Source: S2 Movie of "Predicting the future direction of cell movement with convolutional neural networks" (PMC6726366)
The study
The authors train a convolutional neural network on single image patches of migrating cells, each labelled with the direction the cell later moved (upper right, upper left, lower left or lower right), and test it on several cell types.

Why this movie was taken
It overlays the network's output on the raw time-lapse of one cell type, U373 glioblastoma-astrocytoma cells moving on a polyacrylamide substrate (images from the ISBI 2015 cell tracking challenge). Single panel, phase contrast, no fluorescent marker, 20x objective; images were acquired every 15 min. Each box is the patch given to the network, centred on the cell; its colour and printed label give the predicted direction, not the measured one: red, upper right; blue, upper left; green, lower left; yellow, lower right. For annotation, a direction was assigned once net displacement exceeded 18 µm; cells that did not move that far were left out of the dataset. No clock or scale bar is visible in the first and last frames.

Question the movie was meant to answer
How do the shape and later movement of each boxed cell compare with the direction predicted for it at that time?

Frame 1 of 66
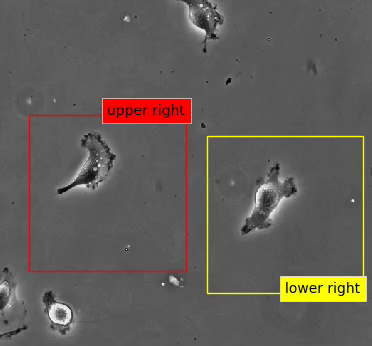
U373 cells are glioma-derived cells that crawl singly here on a polyacrylamide gel. In crawling cells generally, branched actin polymerisation pushes out a thin lamellipodium, integrin adhesions grip the substrate, and myosin II contraction draws the body forward and detaches the rear. Front-rear polarity therefore shapes the cell before it has travelled far, and the experiment asks whether a network can read the coming direction from that shape alone.

The cell predicted to go upper right is strongly polarised. It spreads a broad, crescent-shaped front with a dark, ruffled margin, carries bright granules or vesicles (probably endocytic) just behind it, and tapers to a narrow tail at lower left. Its shape agrees with the prediction.

The cell predicted to go lower right is multipolar. Two separate protrusions reach up and to the upper right, while a broader extension runs to the lower left from a thick, haloed body. No dominant front faces lower right, so its shape gives that call little obvious support; competing protrusions probably leave its direction unsettled.

Among the unboxed cells, one near the lower left is rounded with a bright halo, either weakly spread or perhaps nearing division. One frame shows polarity, not motion, so both predictions remain untested.

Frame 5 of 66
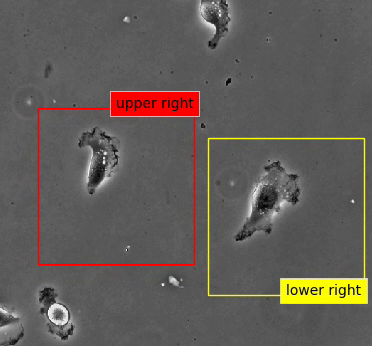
The cell predicted to go upper right has released its rear. Its long lower-left tail collapses into the body, mostly within the first 15 to 30 minutes, while the ruffled front gains much less ground over the hour. Such a recoil suggests that rear adhesions gave way under actomyosin tension. The body has shifted slightly toward upper right, consistent with the prediction, but much of that shift comes from tail retraction. The cell's axis has also turned upward, with a new rear pointing down and a front lobe curling to upper left, so its heading may yet change.

The cell predicted to go lower right has spread rather than travelled. Its two upper protrusions are now joined by a lamella, its body has flattened and lost much of its halo, and its lower-left tip has extended. Opposing ends probably pull against each other; the prediction still lacks support.

The haloed cell stays round and undivided while ruffled protrusions enlarge at both ends, which favours poor spreading over mitosis without settling it.

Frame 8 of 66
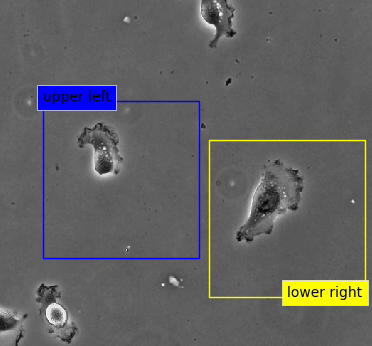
The cell on the left is shortening from behind while its front reorganises. Its pointed rear holds for about 15 minutes, then retracts over the next 30 into a blunt end, probably as myosin II tension pulls the last rear adhesions loose. The leading edge gains little, but the lamella now fans across the top as one ruffled sheet, with its left lobe kept and its right flank reduced to a narrow fringe. The network switches to upper left only in the last frame. The shape makes that plausible, yet the body has so far shifted up and slightly right, so the earlier call fits the movement to date and the new one is untested.

The cell predicted to go lower right consolidates its joined protrusions into a broad lamella facing right and upper right. Its nuclear region barely moves and its lower-left end stays anchored and widens, so the call still lacks clear support.

The haloed cell remains round and undivided after 105 minutes, with both protrusions still spread, further weakening the mitosis reading.

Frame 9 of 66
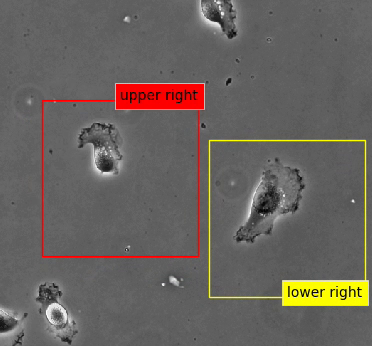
The cell on the left is rounding up its rear while its overall polarity stays the same. The angular rear edge becomes a smooth, blunt curve with almost no forward gain, probably because cortical actomyosin tension pulled in the last small attachment points. The left lobe persists, and a thin, pale lamella now fringes the upper right flank. The body edges very slightly rightward, too little to count as travel. The prediction nevertheless returns to upper right, so the upper left call lasted only one frame. With lobes on both flanks, the cell's shape is probably close to the boundary between the two classes, and neither call is settled.

The unboxed cell at the top edge makes the clearest move: its slender tail retracts within 15 minutes while the neighbouring ruffled edge persists, consistent with adhesion release under tension.

The cell predicted to go lower right keeps its broad right-facing lamella and anchored lower-left end. The haloed cell remains round and undivided.

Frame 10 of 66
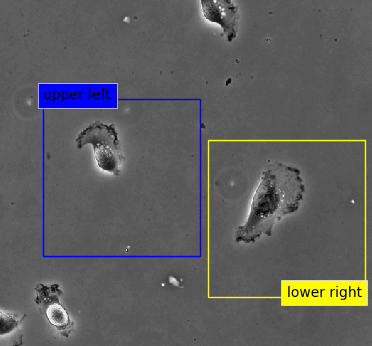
The cell on the left gathers its front into one continuous ruffled crescent as its rear swings to the lower right, so its axis now points to the upper left. The pale lamella on the upper right flank has largely disappeared, probably withdrawn or folded into ruffles, while the left lobe creeps slightly outward. A short tag at the lower right rear probably marks a remaining adhesion. The return to upper left therefore fits the new shape, but the body has hardly moved and the call remains untested.

The haloed cell is becoming asymmetric: its lower protrusion shrinks toward the body within 15 minutes, while the upper one persists and broadens a little. Actomyosin contraction pulling in the weaker end could explain this, and might be an early step in choosing a front. The body stays round, undivided and in place.

The cell predicted to go lower right keeps its right-facing lamella and its lower-left anchor, adding no support for its call.

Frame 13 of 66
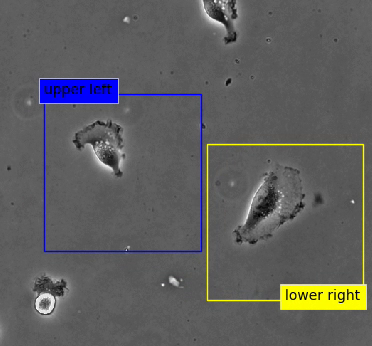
The cell predicted to go lower right is rebuilding its front in that direction. Over 45 minutes its lamella fills the notch above the lower-left end and becomes one continuous sheet. The dark ruffles move from the upper right margin to the lower right, leaving the upper right edge paler and quieter. Actin assembly has probably shifted along the edge, while the smooth, haloed upper-left side looks like a contractile rear. This is the first clear shape support for its call, although the nuclear region has hardly moved.

The cell on the left enlarges its crescent slightly toward the left and draws its lower-right tag into a short tail with a dark foot. Front protrusion against a held rear fits the shape behind the steady upper left call, but the body creeps up and very slightly right. Polarity now points left, while movement supports only "upper".

The haloed cell loses its lower protrusion within 15 minutes and its body jumps toward the upper one, then stops as that protrusion spreads sideways. Adhesion release under tension probably pulled it forward, supporting the idea that it was choosing a front.

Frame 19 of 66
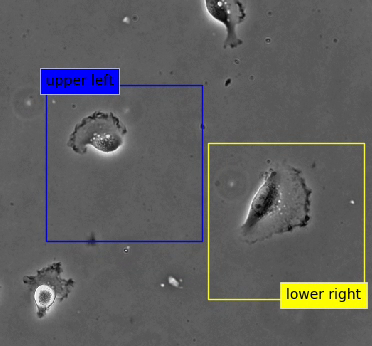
The cell on the left completes another cycle of front advance and rear release. Its tail narrows for about 45 minutes while the ruffled crescent pushes upward, then shortens and disappears over the next 30, leaving a smooth, rounded rear. Tension between the advancing front and a weakening rear adhesion probably drove this recoil. The body now follows the front, but almost straight up: lamella gained on the left flank is nearly matched on the right. Movement supports the "upper" part of its call, not yet the "left".

The cell predicted to go lower right extends its lamella rightward as its lower-left end loses its ruffled foot and draws in, probably relaxing the earlier tug-of-war. Ruffles now line the right margin while the lower edge is pale, so the front faces right more than lower right, and the nuclear region still barely moves.

The haloed cell fans out its upper lamella, shifts toward it and grows a short lower extension. Its halo thins, fitting gradual spreading rather than mitosis.

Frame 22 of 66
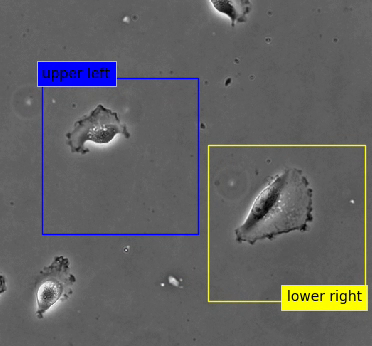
The cell on the left is now stretching its front between two flanks while its rear tightens. The crescent peaks into a blunt apex, a ruffled horn grows down the right flank, and the left lobe holds. Between these gripping ends the rear pulls up into shallow arcs, as expected if a contractile edge spans the adhesions. The body advances mainly upward and slightly left, giving weak support to the "left" part of its call, though the right horn competes.

The cell predicted to go lower right regrows its ruffled lower-left foot within 15 minutes, so the tug-of-war I thought was relaxing has resumed. Ruffles return along its lower edge, and its nuclear region stays put.

The haloed cell loses its left protrusion and narrows its front toward upper right. Its body elongates and dims its halo, fitting spreading and polarisation.

At the top edge, the unboxed cell's tail foot shrinks for 15 minutes before the tail recoils over the next 30, suggesting that adhesion weakening precedes release.

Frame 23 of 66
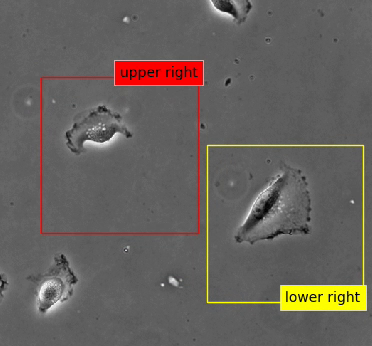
The cell on the left keeps its front stretched between two flanks, but new protrusion favours the left. A thin, pale lamella now reaches beyond the dark ruffles on the upper left flank, probably fresh actin-driven extension, while the sharp apex blunts into thickened ruffles. The right horn lengthens slightly but narrows, and the left lobe draws in the inner part of its foot. The body edges left, so the switch to upper right runs against both the new lamella and the movement over these 15 minutes; the horn may be what tips the call.

The cell predicted to go lower right draws its lower margin into a darker, concave arc between its two lower corners, suggesting tension between adhesions rather than advance. A faint fringe spreads at its upper tip and its nuclear region stays put, so the call gains nothing.

The haloed cell shortens its lower extension as its body shifts slightly up and right, consistent with rear retraction behind its upper-right front, although a faint new left protrusion competes.

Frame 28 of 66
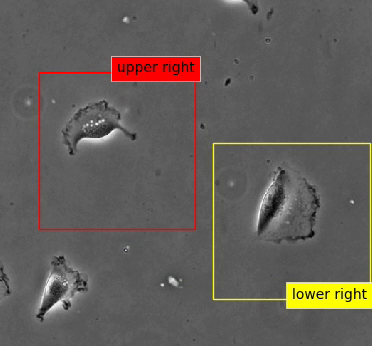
The cell predicted to go lower right has released its lower-left anchor, and its nuclear region finally moves. The foot loses its dark ruffles within about 30 minutes, thins to a pale remnant, then draws in over the next 45. As it does, the body swings upright and shifts right. Weakened adhesion under myosin II tension would explain this order. The right margin bulges outward and the lower edge loses its concave arc, so movement supports "right" in the call, but hardly "lower".

The cell on the left has turned its right horn into a thin, dark-footed stalk. Its shaft thins as the crescent advances up and left, yet the foot creeps outward to the right rather than just holding, so it is probably still protruding as well as gripping. The horn now has the shape of a tail but keeps some of the activity of a competing front. The upper right call persists against the main polarity and the body's drift.

The haloed cell loses its left protrusion, elongates with a lower-left tail and ruffles toward upper right. Its flattened, undivided body now argues strongly for spreading over mitosis, although a small lower-right protrusion adds a competing edge.

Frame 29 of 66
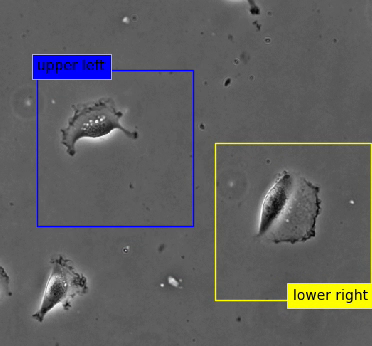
The cell on the left is renewing its leading edge while its rear holds. A thin, pale lamella now extends beyond the dark ruffles across the top and upper left, probably fresh actin-driven protrusion, since those ruffles stay as a line just behind it. The dark-footed stalk barely changes, so the new front advances against a rear adhesion that still grips, and the body creeps only slightly up and left. The call returns to upper left, which suits this polarity and the recent drift better than the upper right call did.

The cell predicted to go lower right continues to pull its body into its lamella. The upper tip retracts right and slightly down, its faint fringe withdraws, and the nuclear region shifts right, while the ruffled right margin hardly advances. Rear contraction, rather than protrusion, probably drives this step, which supports "right" and only weakly "lower".

The haloed cell's small lower-right protrusion shrinks, weakening that competing edge, but its lower-left tail foot widens, so the rear stays anchored.

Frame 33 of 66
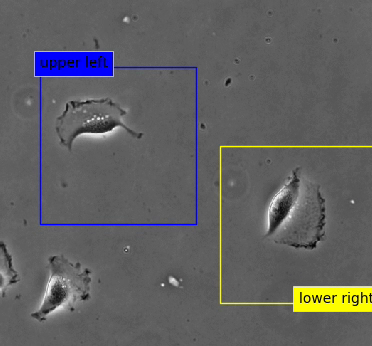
The cell predicted to go lower right now moves that way. Over the hour its body shifts steadily right and slightly down, and its right and lower margins advance with it. Ruffles fade from the upper-right corner and from the inner part of the lower edge, but persist around the lower-right corner, so actin-driven protrusion is probably narrowing toward the predicted direction. The lower-left tip stretches at first, then draws in over the last 30 minutes. This is the first clear movement support for "lower", although a new ruffled projection at the upper tip still resists or competes.

The cell on the left spreads rather than travels. Its lamella widens toward upper left and fills out behind the ruffled margin, while the dark foot of the stalk creeps outward to the right, lengthening the stalk by its own extension. Between these opposed ends the body stays almost in place, edging up and slightly right. The upper left call fits its shape, not yet its displacement.

The haloed cell merges its separate protrusions into one broad lamella facing right and upper right. Its lower-left foot still grips, so polarity is consolidating before much travel.

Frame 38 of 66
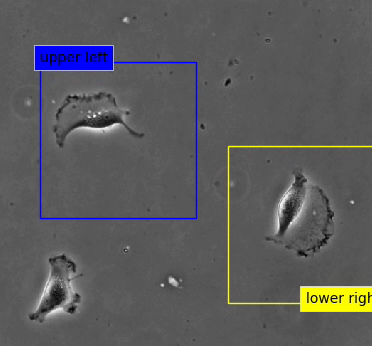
The haloed cell loses its front rather than consolidating it. Its broad lamella thickens into dark ruffles and knobs within 15 minutes, then collapses toward the body over the next 30, leaving a thin strand, probably a retraction fibre. Weak adhesion under the sheet would let contraction pull it back. Separate upper and lower-right protrusions then take over while the lower-left foot holds, so my reading of consolidating polarity was premature.

The cell predicted to go lower right keeps moving right over 75 minutes, its body following the lamella. The lower edge gains some ground, but the body does not descend, and ruffles spread around the whole rounded right margin. Protrusion is therefore not narrowing toward lower right as I suggested; a late lower-left tip and the upper foot probably add drag.

The cell on the left creeps upward with almost no leftward body movement. Its left foot extends and thickens while the stalk stays anchored, leaving a concave rear between them, so "upper" gains support but "left" does not.

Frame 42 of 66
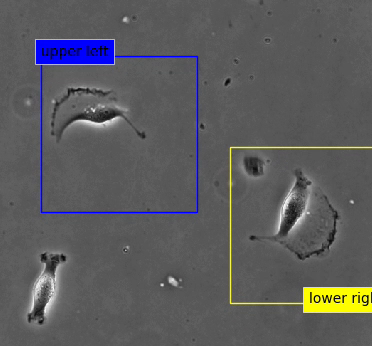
The haloed cell gives up its lower-right protrusion and becomes a bipolar spindle. That protrusion disappears between about 15 and 30 minutes, and the body narrows, shifts left and regains a bright halo, so it is probably thickening as actomyosin pulls in its weakly held side. The upper foot then spreads sideways into two ruffled lobes while the lower foot grips. My note that two protrusions were taking over held only briefly; opposed ends now leave no clear front.

The cell predicted to go lower right pushes its lower-left tip outward for about 45 minutes, fastest in the first 30, then holds it as a thin, dark-footed stalk. Because the tip itself advances, this is active extension, not just a stretched tail. Ruffles fade at upper right and persist from right to lower right, renewing shape support for the call, but the body nearly stalls, edging only slightly right and down. The new stalk probably pulls against the front.

The cell on the left renews its top edge and withdraws the short projection on its right flank. Its body creeps upward against the lengthening stalk, still without clear leftward travel.

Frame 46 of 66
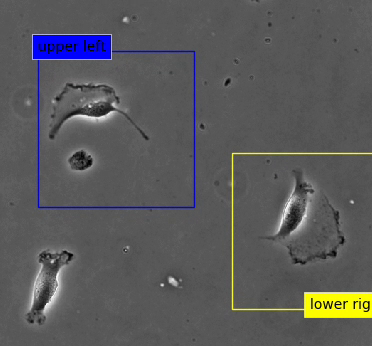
The cell predicted to go lower right lets go of its lower-left stalk and starts moving down. The dark foot persists for 15 minutes, disappears by 30, then the stalk draws in to a thin strand, so the hold I described was brief. Its lamella advances below and to the right with ruffled corners, and the body sinks while the upper tip stays gripped and stretches into a tail. Protrusion, rear polarity and movement now agree better with the call, though "lower" outweighs "right".

The cell on the left pushes a pale lamella into the gap at its upper right within 15 minutes. Ruffles then line it, completing the crescent. Its body moves up and slightly left as the stalk lengthens and its foot thins, probably under tension, so "left" gains modest support.

The haloed cell fans its two upper lobes into one ruffled sheet and its neck widens, giving the upper end an advantage.

A dark, rounded body drifts across far faster than these cells crawl, then stops below the left cell, probably a detached cell settling. The call is unaffected by its presence.

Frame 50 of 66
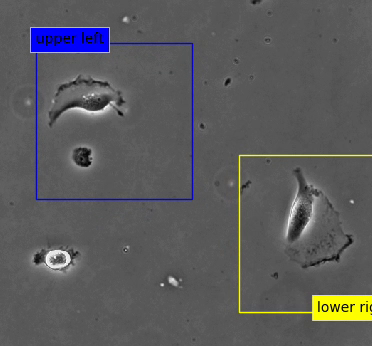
The haloed cell loses its lower grip and rounds up. Its foot holds for 15 minutes, then recoils over the next 15, drawing the body toward the upper sheet. By 45 minutes the body is compact with an intense halo, and the sheet has collapsed into side knobs and fine projections, probably partly retraction fibres. So the upper end's advantage did not become a front. Contraction after adhesion loss explains the recoil, but such complete rounding reopens mitosis; no chromosome plate or division is visible.

The cell on the left releases its long stalk. The tip grips for 30 minutes, then retracts slowly and finally fast, to a short, dark-knobbed remnant. Its left foot also draws up and the ruffled front arches. The body advances mainly upward and slightly left, supporting "upper" most.

The cell predicted to go lower right loses its lower-left strand by 45 minutes. Ruffles concentrate at lower right while the upper tail grips. The body moves right and somewhat down, so the earlier dominance of "lower" did not last.

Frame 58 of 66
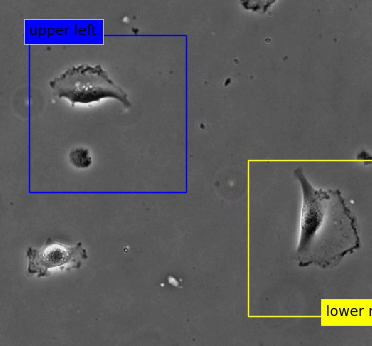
The left cell sheds its last side anchors and now travels in the predicted direction. Its stalk remnant merges into the right corner within 15 minutes, the left foot shortens over the next 30, then grips as a thin point until it lets go in the last 15. The right corner meanwhile draws out into a tapered tail. With its rear held at lower right and its ruffled front arching upward, the body shifts left about as much as up, the clearest support yet for both parts of the call.

The haloed cell respreads undivided over two hours. Its side knobs widen into ruffled lamellae as the body flattens and its halo dims, so detachment followed by renewed adhesion explains the rounding better than mitosis. Opposed lamellae leave it without a front.

The cell predicted to go lower right moves mainly right and slightly down. Ruffles spread up its right margin while the lower edge barely advances and the upper tail still grips, so "right" again outweighs "lower".

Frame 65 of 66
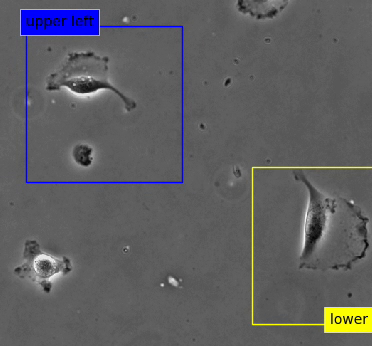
The left cell keeps climbing, but the leftward travel I noted has mostly stalled. Its top edge advances into a fan while the crescent's right flank fades back, and its body follows almost straight up. The angular left rear corner, probably snagged at a dark speck fixed to the gel, is drawn off it during the first hour and smooths out only by about 75 minutes, as if a last attachment gave way. The lower-right foot stays gripped and widens as its tail stretches into a thin stalk, so the rear stays opposite the predicted direction, but movement supports "upper" far more than "left".

The cell predicted to go lower right shifts modestly right and down, in line with its call. Its right margin bulges outward, ruffles fade at the lower-left corner, and the still-gripped upper tail thins under probable tension.

The haloed cell loses its right lamella within 30 minutes, and its body rounds and shifts left and down. Over the next 75 minutes it grows four ruffled protrusions, still undivided. This second round of collapse and respreading favours unstable adhesion over mitosis, and no front has won.

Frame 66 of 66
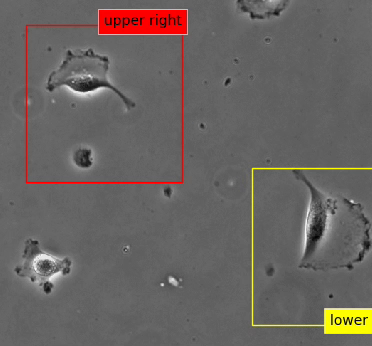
The left cell keeps its front and rear where they were while it renews its upper edge. Ruffles now run continuously from the left corner to the top, where peaks flank a pale strip beyond the dark line, probably fresh actin-driven lamella. The left foot condenses to a point, and the lower-right tail foot narrows but still grips. The body edges up with no rightward shift, so the switch to upper right has little support in shape or recent movement. As this is the last frame, that call remains untested.

The cell predicted to go lower right bulges slightly rightward and its body follows a little, without descending, while the upper tail holds. The haloed cell stays undivided and in place, its upper and left protrusions joined by a thin sheet.

Across the movie, polarity often matches one component of a call, but shifting grip decides how much movement follows, and near-vertical travel leaves the left cell's left-right call least reliable.

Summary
U373 cells crawl singly by extending ruffled lamellae, gripping the gel and retracting weakly held ends. Actin assembly, adhesion and myosin II tension probably drive these steps, but none is labelled.

The left cell starts with an upper-right front and recoils its tail within the first hour. By 2.25 h its axis points upper left, but its body drifts left only from about 4.5 h. From 3 h to the end it climbs in cycles of front advance and rear release, going three to four times as far up as left. A right-flank horn becomes a stalk by 6.75 h, its foot creeping outward to about 11.25 h before it retracts by 12.25 h; a new lower-right tail follows.

The right cell begins multipolar and builds a broad lamella by 3 h. Its nuclear region moves clearly only as its lower-left foot releases, between 5.5 and 6.75 h. It then travels about twice as far right as down, with a near stall at 9.25 to 10.25 h, trailing an upper tail to 16.25 h.

The unboxed haloed cell polarises, loses its front between 8 and 9.25 h, rounds up by about 12 h and respreads undivided.

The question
The movie answers this partly. The right cell keeps one call throughout and eventually moves lower right, although its shape gives little support at frame 1 and clearer support at 13, and its body hardly moves for the first 6 h. The left cell's first upper-right calls fit its net shift from frame 1 to 13. Its upper-left calls suit its shape from frame 10, about two hours before the body drifts left, and fit the net movement from 13 to 66. That movement is mostly upward, with almost no sideways travel between 29 and 44. The upper-right calls at 23 to 28 conflict with the main polarity, and the body moves almost straight up by 46. The final upper-right call cannot be tested. So "upper" is consistently right, while left or right rests on a small sideways component. With two boxed cells, no scale and no displayed tracks, overall accuracy cannot be estimated.

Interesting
1. Some feet lose their dark ruffles or shrink 15 to 30 minutes before the tail recoils (frames 19–22, 23–28, 42–46). Adhesion may weaken before detachment. The sign is not reliable: the right cell's foot faded at 18–19 and regrew at 20, and the haloed cell's foot recoiled at 47–48 without visible fading. I am moderately sure of the order, less of the cause. Imaging paxillin with traction force microscopy would test whether adhesion or force falls first.

2. The left cell's right-flank horn becomes a rear stalk (frames 22–28), yet its foot keeps creeping outward, away from the advancing body, until about frame 46. A tail may therefore be a losing front that still protrudes, not just a leftover adhesion. I am confident of the movement, unsure of the mechanism. Imaging actin and adhesions together, then locally inhibiting Rac or myosin at the foot, would test it.

3. The haloed cell repeatedly loses protrusions and rounds without dividing (frames 38–50 and 58–65). Unstable adhesion is likely: in other work, partial loss of adhesion makes interphase cells round up by actomyosin contraction, leaving retraction fibres much as in mitosis [PMC10165398]. Failed mitosis is not excluded. A chromatin marker would separate these, and varying the gel's ligand density or stiffness would test the role of adhesion.

